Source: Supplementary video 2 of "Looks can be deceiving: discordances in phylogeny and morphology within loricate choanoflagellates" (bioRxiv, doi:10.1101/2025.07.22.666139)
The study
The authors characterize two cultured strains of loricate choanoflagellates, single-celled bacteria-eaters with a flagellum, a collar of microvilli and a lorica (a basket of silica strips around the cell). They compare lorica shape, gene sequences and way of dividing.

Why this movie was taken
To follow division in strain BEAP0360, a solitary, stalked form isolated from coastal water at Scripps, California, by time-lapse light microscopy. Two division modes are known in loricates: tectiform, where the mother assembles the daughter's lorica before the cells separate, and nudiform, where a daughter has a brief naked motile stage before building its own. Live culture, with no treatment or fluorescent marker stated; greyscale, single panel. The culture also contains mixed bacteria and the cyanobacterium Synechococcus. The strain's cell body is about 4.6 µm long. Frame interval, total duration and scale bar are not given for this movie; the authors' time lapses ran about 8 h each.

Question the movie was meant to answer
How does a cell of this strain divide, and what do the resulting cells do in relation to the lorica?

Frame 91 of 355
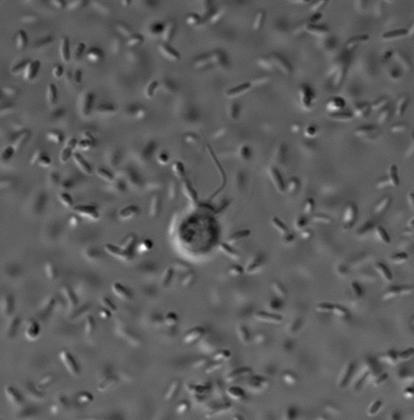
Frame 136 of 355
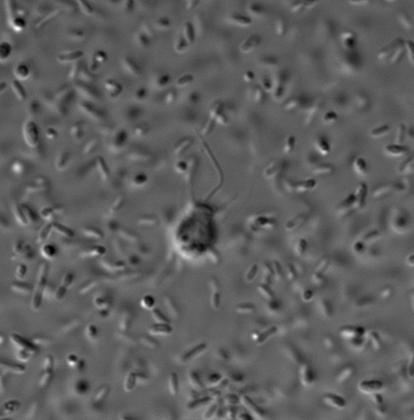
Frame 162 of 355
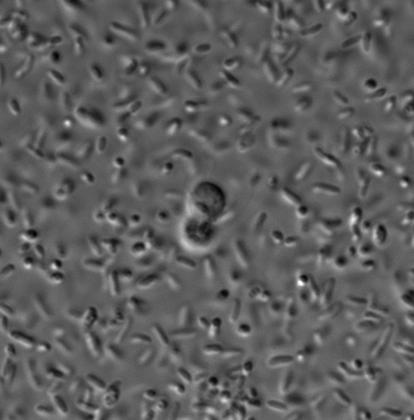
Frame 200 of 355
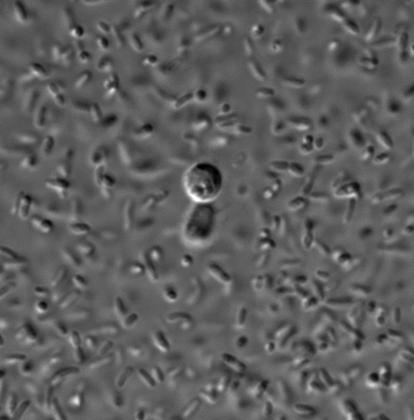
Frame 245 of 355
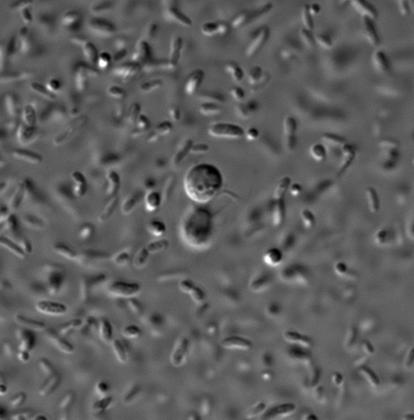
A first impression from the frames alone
One daughter slips backwards into exactly the mother's place. Seen: at 183 the rear daughter is elongated, with a narrow end toward her sister and a broad end at the old site. By 193 to 200 she occupies the mother's former position. Her later apex and flagellum face the same way as the mother's. Inference: returning through a narrow opening in the right orientation suggests guidance, for example by a posterior tether left on the lorica, by filopodia gripping its wall, or by polarity kept through division. Elastic recoil of a retained strand and active crawling are both possible, and this movie cannot separate them.

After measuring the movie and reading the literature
One daughter backs into its mother's glass basket
In the one division filmed, a basket-dwelling single cell moves forward, rounds up and divides, and the rear daughter stretches about 2 µm back into the vacated place within about six frames and then slowly turns to face as the mother did; the authors already report the return, and nothing in the movie shows what guides it.

First, what could not be tested. This is 1 of 1 division in one cell. No label, repeat, or resolved chamber wall is available, so no mechanism of return is shown. The one test for a guiding strand was negative: image ridges in the vacated site at frames 166-176 reach only the 73rd percentile of 216 control patches, while the same measure finds the flagellum region (90th-98th percentile) in 5 of 6 windows. A finer strand could still be missed.

The observation itself holds. The mother loses her flagellum at about frame 159, leaves her resting place by 165-166, rounds up, and cleaves diagonally at 173-176. The sister nearer the vacated site then goes back. Her rear edge advances 20 px (about 2 µm) between frames 177 and 182 and stays there. The rear extends while the front stays put, her length rises from 38 to 54 px, and only afterwards does the front withdraw. Drift of about 4 px across the later movie cannot explain this. A change of focal depth might contribute to the apparent shape change.

'Exactly the mother's place' is too strong. The front end matches within about 0.3 µm, but the rear ends about 1.5 µm short, in a cell of half the projected area. 'In the right orientation' is wrong for the moment of arrival: she enters at about -42 degrees and reaches the mother's range (-8 to -15) only around frames 263-279. The turning has plateaus and a small overshoot after the sister leaves, so it is not cleanly a settling process. Collar spikes do appear at the correct end by 188-190.

My reading, about 50%, is that little guidance is needed. The rounded mother still overlapped the front of her old site, and the returning daughter is the one facing it. SEM shows a dense posterior chamber below a wider front one. Rearward extension into that space, with a sister in front, would account for position and shortfall. This is inference; a tether (25%) or filopodia (15%) remain possible.

The authors already report the event. Supplementary Figure 2, from this movie, says the 'mother cell re-enters' a chamber and the daughter swims away. They give no shape change, alignment or mechanism, seem to swap chamber names, and print times that do not fit a constant interval. The other movie shows a tectiform strain dividing inside its lorica and cannot test repetition. In Diaphanoeca one protoplast stays and a strand moves the other out (PMC6787020); choanoflagellate deformability is published (PMC7895527). What is left as new is a small kinematic description of one cell.

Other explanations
1. Posterior tether or strand recoiling or reeled in, about 25%. For: fast then slowing approach; front sister also has a rear-pointing tail at 179-181; faint streaks below the round cell at 168-176. Against: ridge strength in the vacated site at 166-176 is only at the 73rd percentile of 216 control patches, so no strand is detected; the same measure puts the flagellum region at the 90th-98th percentile in 5 of 6 windows, missing 1 (35th). A strand thinner than a flagellum, or a moving one, could be missed. The streaks may be lorica strips or bacteria, and the tail may be the cytokinetic bridge.

2. Rear filopodia gripping the wall, about 15%. For: basal filopodia are known in choanoflagellates (PMC10770216). Against: none resolved.

3. Pushing by the sister or by separation, about 5%. Against: the sister's front edge stays at y 162-164 from 179 while the rear daughter lengthens.

4. Something not considered, about 5%.

Drift or focus as the cause of the displacement: rejected, 20 px in 5 frames against about 4 px of drift over the whole later movie. The two sisters do differ in contrast and probably in focal depth, so part of the 2D shape change and area ratio may be out-of-plane movement; this was not tested.

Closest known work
Nearest: the source preprint 10.1101/2025.07.22.666139 (opened), same event, 'mother cell re-enters'. Left as new: only the kinematic detail in one cell (rear-first extension, apex match, late alignment).

PMC6787020 (opened passages): Diaphanoeca grandis, tectiform; divides inside the lorica, one protoplast remains, and an elongated cytoplasmic strand moves the other OUT. Same: one sister keeps the lorica, and a strand exists. Differs: no exit before cleavage and no return.

PMC7895527 (opened passages): confined choanoflagellates become amoeboid; Acanthoeca spectabilis extends blebs; escaping S. rosetta elongate then round up; cites Leadbeater 2015 for deformation before division. Differs: imposed confinement, not division.

PMC10770216 (opened passages): basal filopodia and filopodial walking before theca secretion; not lorica re-entry.

PMC11853588 (abstract only): in a tintinnid ciliate the rear division product keeps the lorica; unrelated group.

Leadbeater's monograph and the classic nudiform papers were not reachable, so absence of earlier descriptions is not established.

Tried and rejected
Strand search behind the round cell: negative, 73rd percentile of 216 control patches, with the flagellum control found in 5 of 6 windows. Median images of the vacated site: ambiguous streaks. Per-frame segmentation at one threshold merged sisters with bacteria in some frames; replaced by stage medians, a kymograph and four thresholds. Single-patch drift was poor in early frames (r 0.24); replaced by four patches. Frame interval from the printed times: inconsistent. Matching the 03:25:30 panel to a frame: failed.

